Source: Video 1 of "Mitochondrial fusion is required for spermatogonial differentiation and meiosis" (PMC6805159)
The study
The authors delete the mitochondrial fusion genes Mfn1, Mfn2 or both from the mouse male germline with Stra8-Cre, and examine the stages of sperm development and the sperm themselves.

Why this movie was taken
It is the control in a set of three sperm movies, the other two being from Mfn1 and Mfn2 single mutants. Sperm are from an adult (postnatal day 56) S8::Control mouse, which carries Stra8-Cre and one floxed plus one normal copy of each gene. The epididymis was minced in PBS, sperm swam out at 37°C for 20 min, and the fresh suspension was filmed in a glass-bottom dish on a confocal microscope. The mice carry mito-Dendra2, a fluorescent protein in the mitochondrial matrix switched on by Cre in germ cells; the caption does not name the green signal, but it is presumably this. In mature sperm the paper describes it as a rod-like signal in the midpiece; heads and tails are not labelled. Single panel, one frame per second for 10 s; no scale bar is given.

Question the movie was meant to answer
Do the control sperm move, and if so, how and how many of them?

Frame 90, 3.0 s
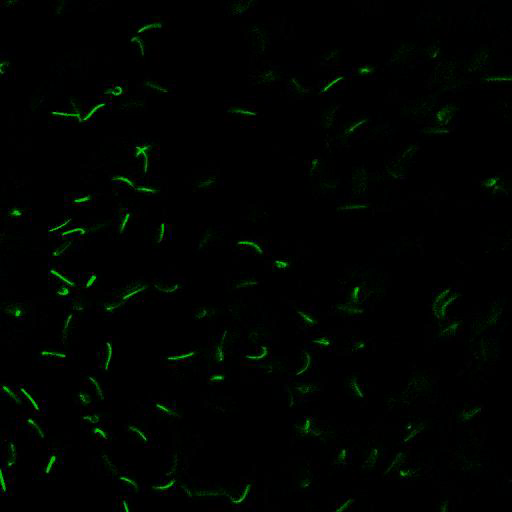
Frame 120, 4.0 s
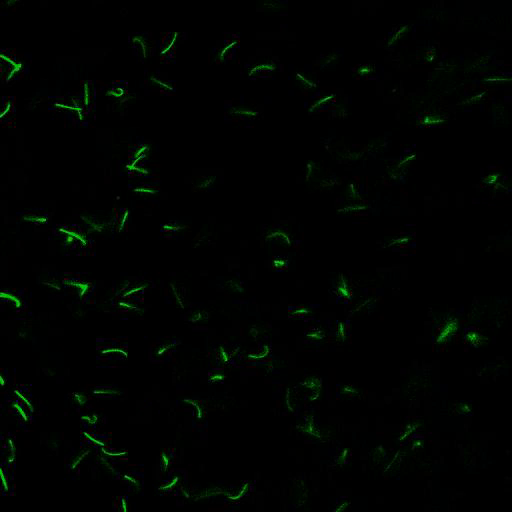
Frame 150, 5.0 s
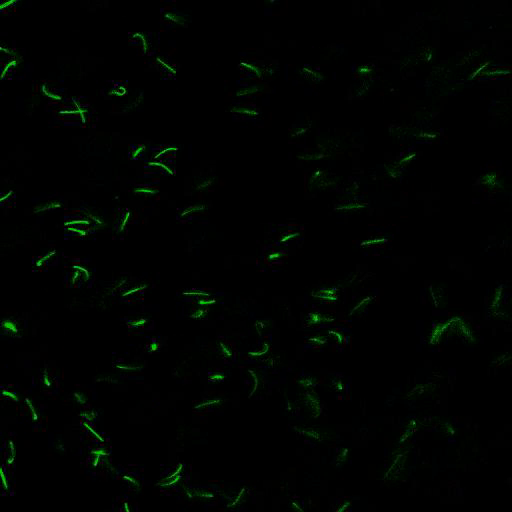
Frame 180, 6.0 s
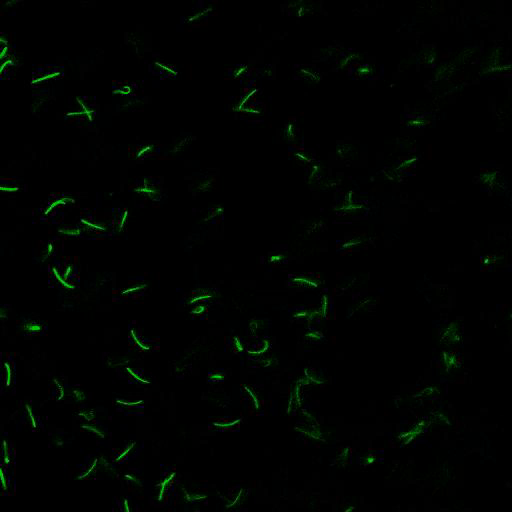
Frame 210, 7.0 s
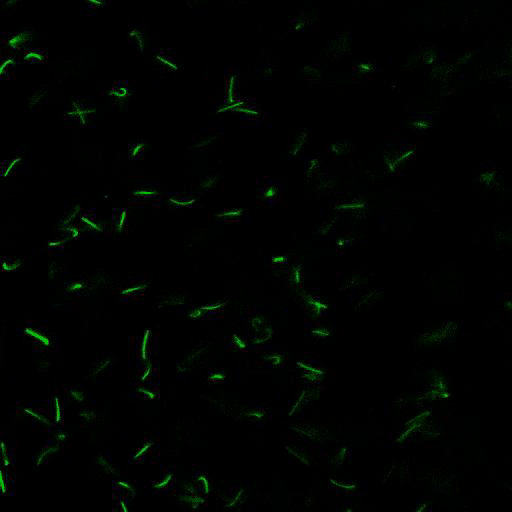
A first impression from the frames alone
A still sperm appears to gain a crossed partner, and the two stay together for about 5 s. Seen: one straight midpiece keeps its pose from 0 to 3 s with only slight creep. An S-shaped midpiece touches it at 3 s and a steep one stands over it at 4 s. From 5 to 9 s an X-shaped pair occupies the site, shifts as a unit and blurs together at 9 s. The notes treat the pair as pose-holding and do not trace how it formed. Inference: a swimmer may have stuck to an immotile cell and stopped making headway, the first step of agglutination. The arriving cell and the later partner may not be the same sperm, because frames are 1 s apart. Two cells crossing at different depths would look similar but should not stay crossed this long unless both were already still.

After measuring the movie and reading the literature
Crossed sperm pair was there before the visitor
In one control sperm movie a swimmer seems to stick to a still sperm, but the crossed partner can already be seen, dim, beside the still cell in all three images before the visit, so this pair is not a capture; why the two then move in step is untested.

The question was whether a swimming control sperm stuck to an immotile one and stayed crossed with it for about 5 s. Two limits come first. The movie has ten real images, one per second, of one plane and with only midpieces labelled, so neither contact nor depth can be tested. And the identity of a dim cell from image to image rests on its place and pose: automatic filters at the site were not distinctive, or were contaminated by neighbours.

The X-shaped pair is real at 5-9 s, and so is the visit at 3-4 s. The link between them is not supported. With the display brightened, a steep, dim midpiece stands just right of the straight one in 3 of 3 images before the visit, in the pose of the later partner: 55-62 degrees then, 58-68 degrees at 3-7 s. It was overlooked because it is about 35 grey levels against about 160 for its neighbour. In 2 of 2 visit images the straight cell, the steep cell and the visitor are seen together. From 5 s no third midpiece lies on the pair; a curved one up and left is probably the visitor leaving.

The pair is not rigid. The straight cell turns by about 43 degrees, and the steep cell's lower tip slides from 35 to 9 px along it. Yet the two are coordinated. Their x steps correlate at 0.87, and the steep cell also steps with a hook-shaped midpiece some 30 px away (0.82). I first put this down to local flow. A control weakens that: of 28 pairs among eight other or neighbouring persistent objects, one reaches 0.8, and none reaches 0.87; the one close pair shows no shared motion. A loose link through unlabelled tails or debris, older than the movie, therefore stays open at about 30%. Plain overlap of two resting cells remains likelier, at about 60%, since about three chance crossings per image are expected at this density.

In Video 3 the one encounter followed ended with the swimmer leaving. Video 2 offered no encounter in its ten images.

The paper uses the movie only for motility. Figure 1H gives about 42% motile control sperm, so resting cells are expected, and neither the text nor Figure 8 supplement 3 mentions pairs. Published work finds little glass adhesion of epididymal mouse sperm and rare linkage in the house mouse. For this one pair, I am about 90% confident that the visitor did not become the partner. The cause of the later shared motion is untested.

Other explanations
(1) Swimmer sticks to an immotile cell (first reader). FOR: close apposition in 2 images. AGAINST: B in 3 of 3 earlier images, three midpieces in 2 of 2 visit images. About 5%; a further 5% or so for other replacements of B between images.
(2) A and B, perhaps with the hook-shaped cell, loosely linked by unlabelled heads, tails or debris before the movie began. FOR: r=0.87 and 0.82 against 1 of 28 control pairs at or above 0.8; near-fixed angle at 5-8 s. AGAINST: B's tip slides about 14 px along A from 5 to 9 s; a still rod at (145,190), not near the pair, also steps with the hook-shaped cell (r=0.80), though by small amounts. About 30%.
(3) The passing swimmer stirred the two together. FOR: A speeds up after 3 s, B brightens at 4 s. AGAINST: A was already turning and the gap closing at 0-2 s. One event, so cannot be separated; about 20%, may combine with either reading.
(4) Compression or repeated frames: images are each held about 30 frames, but the rods persist across independent images. Under 3%.

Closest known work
PMC4440731 (opened): mouse sperm on glass; 74.8% of ejaculated but 6.9% of epididymal sperm adhered, by head or droplet. Same: fresh mouse sperm over glass. Differs: cell-glass adhesion, with BSA in the medium.
PMC11584178 (opened): house mouse sperm linkage rare, three identifiable cases in over 100 h. Same: mouse sperm pairs with parts of tail unlabelled. Differs: co-moving swimmers in the female tract.
PMC8471468, PMC4123693, PMC9338266 (abstracts only): aggregation in Peromyscus, bundles in chicken. Nothing is left as new: the capture is not supported, and an overlap of resting sperm is ordinary.

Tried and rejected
Oriented filters for B at 0-3 s: not distinctive or contaminated by neighbours, so not used as proof. Local flow as an established cause: withdrawn after the control pairs. Rigid pair: contradicted by sliding. Stage drift: no steady shift. General bleaching: whole-field signal falls little, so A's loss of about 70% is not bleaching. Several still rods were lost in some images (nan) and were not used. Searches for agglutination, glass sticking, collisions and trains found no matching report.

